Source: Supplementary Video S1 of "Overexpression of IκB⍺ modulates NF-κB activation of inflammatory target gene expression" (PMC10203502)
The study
The authors make human SK-N-AS neuroblastoma cell lines carrying extra copies of the IκBα gene, and ask how the levels of IκBα (an inhibitor of NF-κB) and p65 (an NF-κB transcription factor) affect the response to the inflammatory cytokine TNFα.

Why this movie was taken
It is part of the live-cell description of the reporter lines. The cells are Clone A, with a stably integrated bacterial artificial chromosome expressing IκBα-eGFP under its own regulatory sequences, also transduced with lentivirus expressing p65-mCherry from a constitutive promoter. Confocal time lapse at 37°C. Panels: IκBα-eGFP (green, top left), p65-mCherry (magenta, top right), merge (bottom left), and an unlabelled greyscale view that looks like transmitted light (bottom right). The clock runs from -00:15 to 20:30 h, about 5 min per frame; time zero is presumably the addition of TNFα (10 ng/mL, continuous), although the caption does not say so. The scale bar length is not stated for the movie.

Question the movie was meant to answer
Do the amount and location of IκBα and p65 change in individual cells over time after TNFα, and how do the two proteins and neighbouring cells compare?

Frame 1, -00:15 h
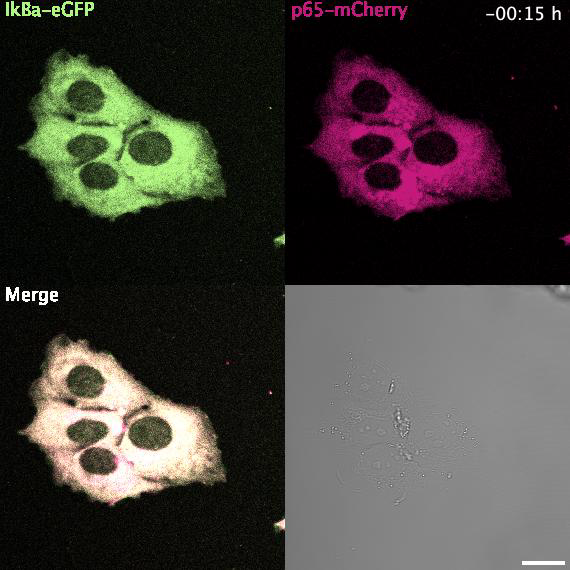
Four touching SK-N-AS cells hold NF-κB in its resting state: p65-mCherry fills the cytoplasm and is nearly absent from the nuclei, and IκBα-eGFP occupies the same cytoplasm. This is what is expected if IκBα binds p65 dimers, masks their nuclear localisation signals and, through its own export signal, carries complexes back out of the nucleus, although overlap at this resolution cannot prove binding. The nuclei keep a faint IκBα-eGFP signal but almost no p65, which may be free IκBα shuttling through, or partly out-of-focus light and background.

From other work, TNFα activates the IKK complex, which phosphorylates IκBα and so marks it for ubiquitination and proteasomal destruction. Freed p65 enters the nucleus and switches on targets including the IκBα gene, whose new product pulls p65 back out. Here the IκBα reporter carries its own regulatory sequences, so it should report both destruction and p65-driven resynthesis, whereas p65-mCherry is made constitutively and should mainly report location.

The cells already differ. The large right-hand cell has the most IκBα, though its signal partly saturates the display. Relative to p65, IκBα is lowest in the lowest cell, slightly higher in the middle-left one and highest in the upper one. That balance could shape how strongly and how synchronously each responds once TNFα arrives, presumably in 15 minutes.

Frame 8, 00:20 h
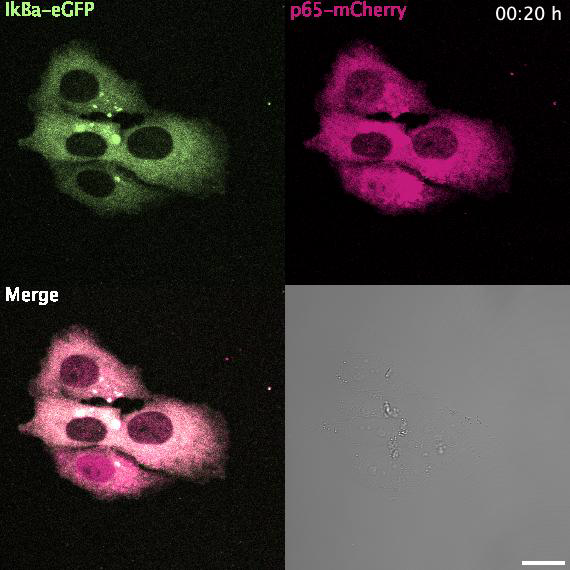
The cells are destroying IκBα and releasing p65, which fits TNFα arriving at time zero and activating IKK. Cytoplasmic IκBα-eGFP is still strong at 00:10, then falls steeply. It drops to half its 00:00 level after about 14 minutes in the lowest cell, 16 in the upper and 19-20 in the other two. Photobleaching is unlikely to explain this, because the drop starts abruptly and differs between neighbours.

p65 follows cell by cell. In the lowest cell it is already entering the nucleus at 00:15, and by 00:20 the nucleus is at least as bright as the cytoplasm. The upper and right-hand nuclei have reached about half the cytoplasmic level by then, and the middle-left nucleus, the laggard, about a third. A low starting IκBα-to-p65 ratio may help the lowest cell import first, but it cannot set the order alone: the middle-left cell had nearly as low a ratio and lags, and the upper cell had the highest yet comes second. Differences in receptor or IKK activity may matter as much.

As the diffuse pool shrinks, bright IκBα foci appear beside several nuclei from 00:15. They may be sites where ubiquitinated IκBα gathers for proteasomal destruction, or aggregates of the overexpressed fusion; no marker here distinguishes these.

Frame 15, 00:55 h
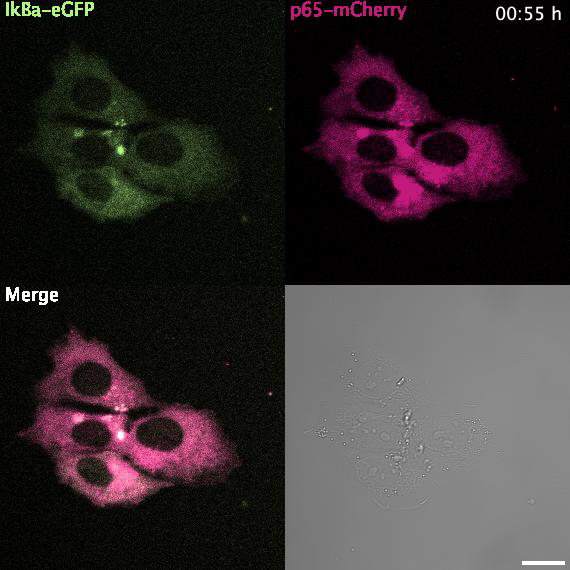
The cells complete their first pulse of nuclear NF-κB and begin shutting it off, in roughly the order they started. The lowest cell, first to import p65, is already losing it from the nucleus at 00:30 and has nearly cleared it by 00:35. The upper and right-hand nuclei come closest to matching their cytoplasm around 00:25-00:30, while the middle-left cell manages only weak, late entry. By 00:45 all four nuclei exclude p65.

Diffuse IκBα-eGFP is still low or falling as p65 leaves, and clear recovery comes later: by 00:55 the lowest cell has brightened, with faint signal in its nucleus. This fits p65-driven IκBα resynthesis. The visible lag probably reflects eGFP maturation and untagged endogenous IκBα, which could export p65 unseen; other export routes remain possible.

Several IκBα foci outlast the diffuse pool, though they thin out, suggesting slower clearance there.

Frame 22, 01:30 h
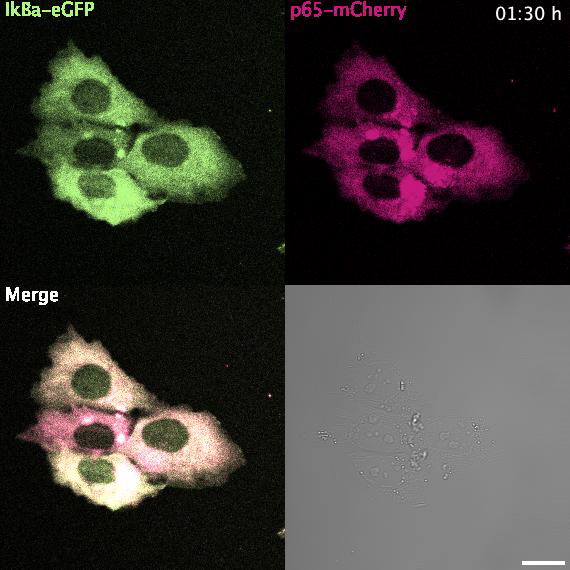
The cells are rebuilding IκBα, and how much each makes tracks how strongly its p65 entered the nucleus. The lowest cell, with the earliest and fullest entry, leads and is now the brightest in IκBα-eGFP, although it began relatively poor in it. The upper and right-hand cells climb steeply from about 01:05, while the middle-left cell, with only weak entry, recovers least, to roughly two-thirds of its starting brightness. This graded response in neighbours sharing one medium supports p65-driven transcription of the IκBα reporter, though differing IKK activity or reporter capacity could contribute. p65-mCherry does not rise in parallel, which argues against a focus or gain change.

With TNFα presumably still present, net accumulation means synthesis now outpaces destruction, probably because IKK activity has fallen from its peak. New IκBα also reaches the nuclei of the three brighter cells while p65 stays out, consistent with free IκBα shuttling through. The foci beside the middle-left nucleus persist but shrink.

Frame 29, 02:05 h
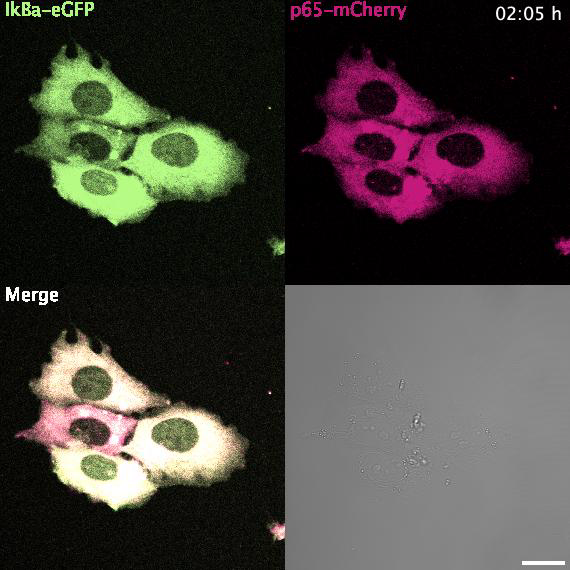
The cells keep p65 switched off while IκBα accumulates beyond what the first shutdown needed. The right-hand cell gains most: its IκBα-eGFP rises relative to p65 and now rivals the lowest cell's, though display saturation hides which has more. The upper cell rises more modestly, and the middle-left cell, the weakest responder, stays p65-rich. p65-mCherry also brightens from about 01:55, so a change in focus or cell thickness probably exaggerates the absolute gain; the shifting ratio still supports real IκBα accumulation.

All four nuclei still largely exclude p65, with no second wave of import. Continued accumulation after p65 has left probably reflects persisting IκBα mRNA and maturing eGFP, with degradation now slow. This surplus could delay or dampen re-entry while TNFα persists. The middle-left cell's foci persist beside its nucleus but stand out less as diffuse IκBα refills the cytoplasm around them, so they outlast a whole round of loss and recovery rather than being promptly cleared.

The upper cell's free edge draws inward between thin spikes, suggesting local retraction from remaining adhesions.

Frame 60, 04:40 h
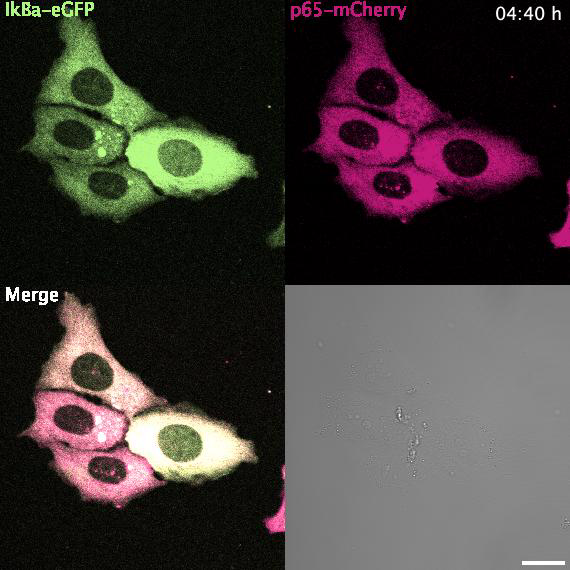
The cells run a second, less synchronous NF-κB cycle, and three of the four begin losing IκBα for a third, which fits IKK being reactivated under continuing TNFα. IκBα falls first in the upper and middle-left cells, whose nuclei fill with p65 at 02:40-02:45. The right-hand nucleus follows at 03:00, and the lowest cell, leader of the first pulse, comes last at 03:05. First-pulse peaks fell within about 10 minutes; these span 25.

Entry is fuller than before in three cells. p65 in the upper and right-hand nuclei reaches about twice its cytoplasmic level, against rough parity in the first pulse. Only the lowest cell imports less than before, so its large IκBα surplus may have braked it. The right-hand cell's similarly bright IκBα delayed entry at most, and IKK recovery could also set the order. By 03:20 all four nuclei have largely cleared p65, while IκBα in the right-hand and lowest cells has barely begun to recover.

The middle-left and upper cells rebuild IκBα by about 04:05 and lose it again by 04:40, as does the lowest, while the right-hand cell stays high. The middle-left foci brighten with each loss and p65 is enriched at the same sites, so they hold both proteins, whether as degradation sites or aggregates.

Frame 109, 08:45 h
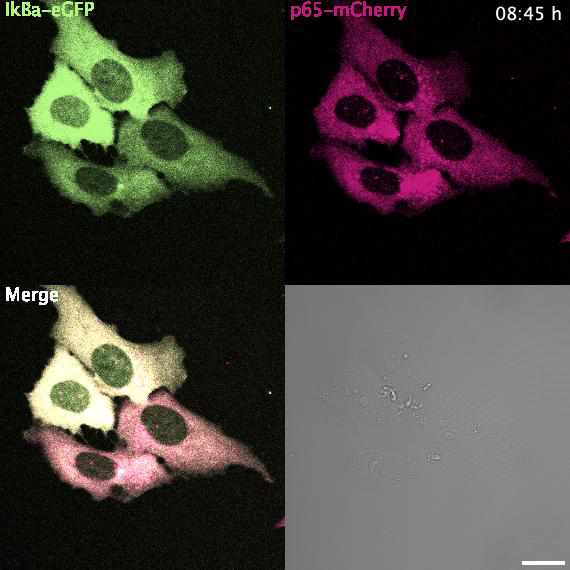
The cells complete a third and a fourth NF-κB round, each increasingly on its own schedule, which fits a self-sustaining IκBα feedback loop under persistent TNFα. In the third, p65 fills the middle-left, lowest and upper nuclei between 04:55 and 05:10 as their IκBα all but disappears, and the right-hand nucleus at 05:30. In the fourth, the lowest cell leads with entry by 07:10, the middle-left follows at 07:30 and the upper at 07:45, both after or just as the lowest re-excludes p65, and the right-hand cell comes last at 08:00, clearing by 08:20. The spread grows from 35 to 50 minutes. By 08:45 the right-hand cell is rebuilding IκBα while the lowest is falling again.

One round takes about 2 h 10 min in the lowest cell and 2 h 30 min in the right-hand one, slower than the roughly 100 min average of a comparable SK-N-AS IκBα-eGFP line [PMC4935804]. The changing order argues against a shared external pacemaker; each cell's own protein levels and IKK recovery probably set its phase. Strong rebounds show little damping, though display saturation limits comparison.

IκBα foci return with each loss in three cells. The right-hand cell loses IκBα without bright foci, though fine p65 puncta gather beside its nucleus, so prominent IκBα foci appear unnecessary for degradation.

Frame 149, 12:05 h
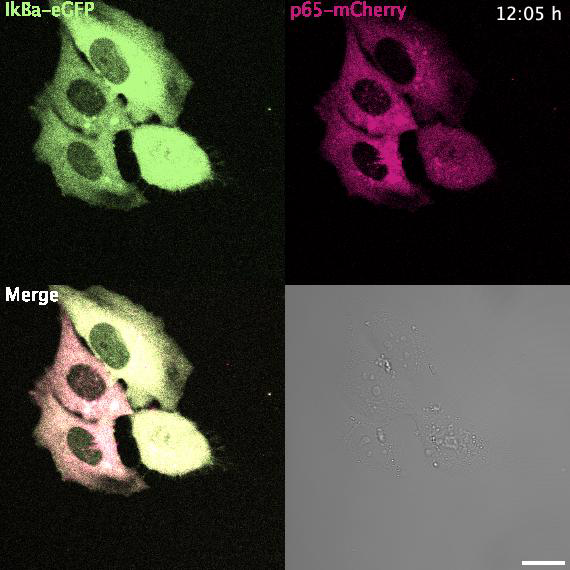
The right-hand cell is probably entering mitosis, while all four cells ran further NF-κB rounds on the way. By 12:05 this cell has rounded up, pulled away from its neighbours leaving thin retraction fibres, and lost its nuclear boundary, with both fusions spread through the cell body from 12:00. Nuclear envelope breakdown would mix the compartments this way. Because IκBα stays high, unlike in its earlier p65 entries, this is probably not TNFα-driven import. Early cell death remains possible without a DNA marker, but no blebbing is visible.

The lowest cell completes two rounds, with p65 in its nucleus at 09:15 and again at 11:05. The middle-left and upper cells let p65 in at about 10:10-10:15, and the right-hand cell at 10:35 with IκBα almost gone; each then excludes it and rebuilds IκBα. The lowest cell therefore cycles about every two hours, whereas the right-hand cell took about two hours thirty-five since its last entry. Such period differences pull neighbours out of phase even in shared medium. The p65-rich lowest cell cycles faster, but four cells cannot establish why.

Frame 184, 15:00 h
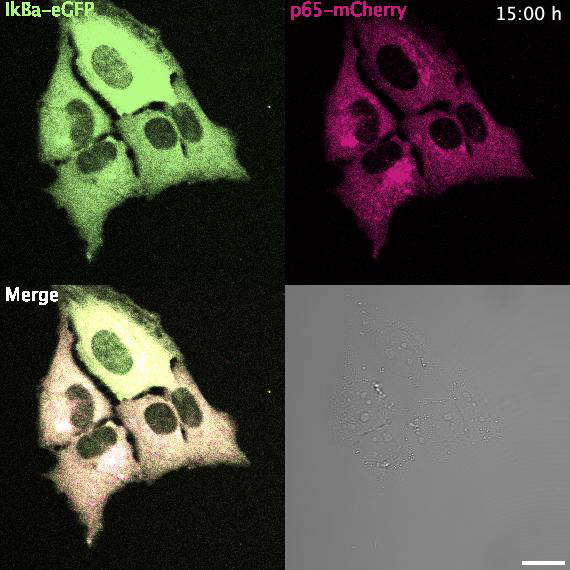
The right-hand cell divides and hands its high IκBα to both daughters, confirming mitosis rather than death. At 12:35 it is a sphere with a metaphase-like band in the transmitted-light view, and by 12:45 it is two cells. At 13:05 the daughters are flattening and the nucleus of the outer one already excludes p65; by 14:00 both do, so nuclear envelopes and transport have been rebuilt.

This lineage misses its next NF-κB round. p65 last entered at 10:35, so at its earlier pace another entry was due near 13:05, yet IκBα stays high and neither daughter imports p65 by 15:00. IκBα-eGFP dims in both from about 13:50, but p65-mCherry also dims as they spread, so flattening may explain much of that fall. Mitosis may interrupt IKK signalling or IκBα turnover; rounding exaggerates brightness at 12:35. One lineage cannot settle this.

The other cells keep cycling. p65 partly enters the middle-left nucleus at 12:30, nearly fills the upper one at 13:00, and fills the lowest at 13:25, leaving it by 13:35 as IκBα bottoms out. Entry in the upper and middle-left nuclei is now weaker than in their earlier rounds. All three then rebuild IκBα.

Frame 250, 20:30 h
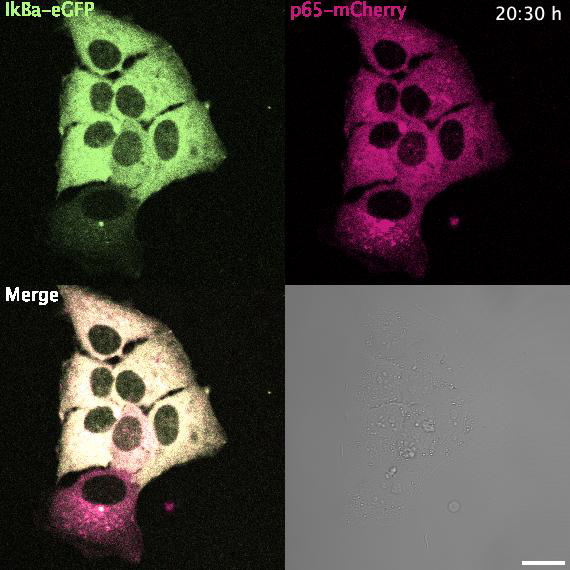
Full NF-κB cycling now continues in only one cell, the undivided lowest one. p65 fills or nearly fills its nucleus at 15:50, 18:05 and 20:10, leaving within about 20 minutes each time, and IκBα rebounds between entries while its focus returns with each loss. Rounds of about two hours to two hours twenty match its earlier pace, so its loop shows little slowing under continued TNFα.

The other cells keep IκBα comparatively high and p65 largely out. The upper cell holds its rebuilt IκBα until its nuclear boundary dissolves at 17:00 and is two cells by 17:40. The left-hand cell rounds up by 17:50, is two cells by 18:30 and has reformed nuclei by 19:05. Neither shows full p65 entry in the hours before dividing, so their pause precedes mitosis, and none of their daughters imports p65 by 20:30. S phase weakens or delays NF-κB responses in other work [PMC4869934]; damping of the loop in these cells is an alternative.

The sisters from the first division make only shallow IκBα dips, the central one lowest near 17:05 and the right-hand one near 18:40, without clear p65 entry, so any inherited synchrony is lost within hours. The central sister loses IκBα again after 19:40 and begins partial p65 import by 20:30.

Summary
These cells run NF-κB as a repeating negative-feedback loop. At rest, IκBα and p65 share the cytoplasm (-00:15). After presumed TNFα addition at 00:00, IκBα-eGFP collapses by 00:20, probably through IKK-triggered degradation, and p65 enters nuclei. By 00:45 all four nuclei exclude p65, and IκBα is rebuilt from 00:55 to 02:05, as expected if p65 drives its own inhibitor's gene. Further rounds bring p65 back at 02:40-03:05, 04:55-05:30, 07:10-08:00 and 09:15-10:35, so peak entry spreads from 10 to 80 minutes between neighbours. Early rounds strengthen: p65 in the upper and right-hand nuclei reaches about twice its cytoplasmic level from the second round, against parity in the first. The upper and middle-left cells then weaken, making their last full or partial entries at 13:00 and 12:30. The right-hand cell enters last at 10:35 and divides at 12:00-12:45; the upper cell divides at 17:00-17:40 and the left-hand cell by 18:30. Of the seven cells at 20:30, only the undivided lowest one still runs full rounds.

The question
The movie answers clearly that both proteins change in single cells, but in different ways. IκBα changes mainly in amount, falling and recovering (00:20, 00:55, 04:40), whereas p65 changes mainly in location, entering nuclei as IκBα nears its low (00:20, 02:45, 05:30, 08:00, 10:35). Neighbours share the pattern but differ in strength, period and phase: at 04:40 the right-hand cell is IκBα-rich while the middle-left and lowest are losing it, and at 20:30 the lowest is depleted beside IκBα-rich cells. It answers only partly why. The lowest cell, poorest in IκBα relative to p65, cycles fastest, about every 2 h 10 min, the middle-left about every 2 h 25 min, and the right-hand and upper about every 2 h 30 min. That order broadly follows the starting ratio, but the order of the first response does not, and four starting cells with no untreated control cannot show that the ratio sets timing.

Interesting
P65 leaves nuclei 10-35 minutes before IκBα-eGFP clearly recovers, round after round (00:45, 03:20, 13:35, 20:30). Untagged IκBα, slow eGFP maturation or IκBε could explain this. The order is well supported, the cause is not. Tagging endogenous IκBα, or removing IκBα or IκBε separately, would test it.

Three of the four original lineages stop full p65 entry by about 13:00 while the lowest continues. Division alone is a poor explanation: the upper and left-hand cells stop some four to five hours before they divide, whereas the right-hand cell had a full round only about 85 minutes before. S phase weakens or delays NF-κB responses [PMC4869934], but general damping or a falling TNFα supply, with the lowest cell most resistant, would also fit. In a comparable line, time since division did not predict responses to TNFα pulses [PMC4935804]. I am moderately confident of the pattern and unsure of the cause. A cell-cycle reporter with IKK activity measurements, and fresh TNFα at 14 hours, would test it.

IκBα foci recur beside nuclei during IκBα loss, hold p65 as well, and one persists at 20:30. They could be degradation sites or aggregates of the fusions. Recurrence is clear, but the right-hand cell's collapse without bright foci shows they may not be required. Proteasome and aggresome markers, proteasome inhibition and a non-phosphorylatable IκBα would distinguish these.

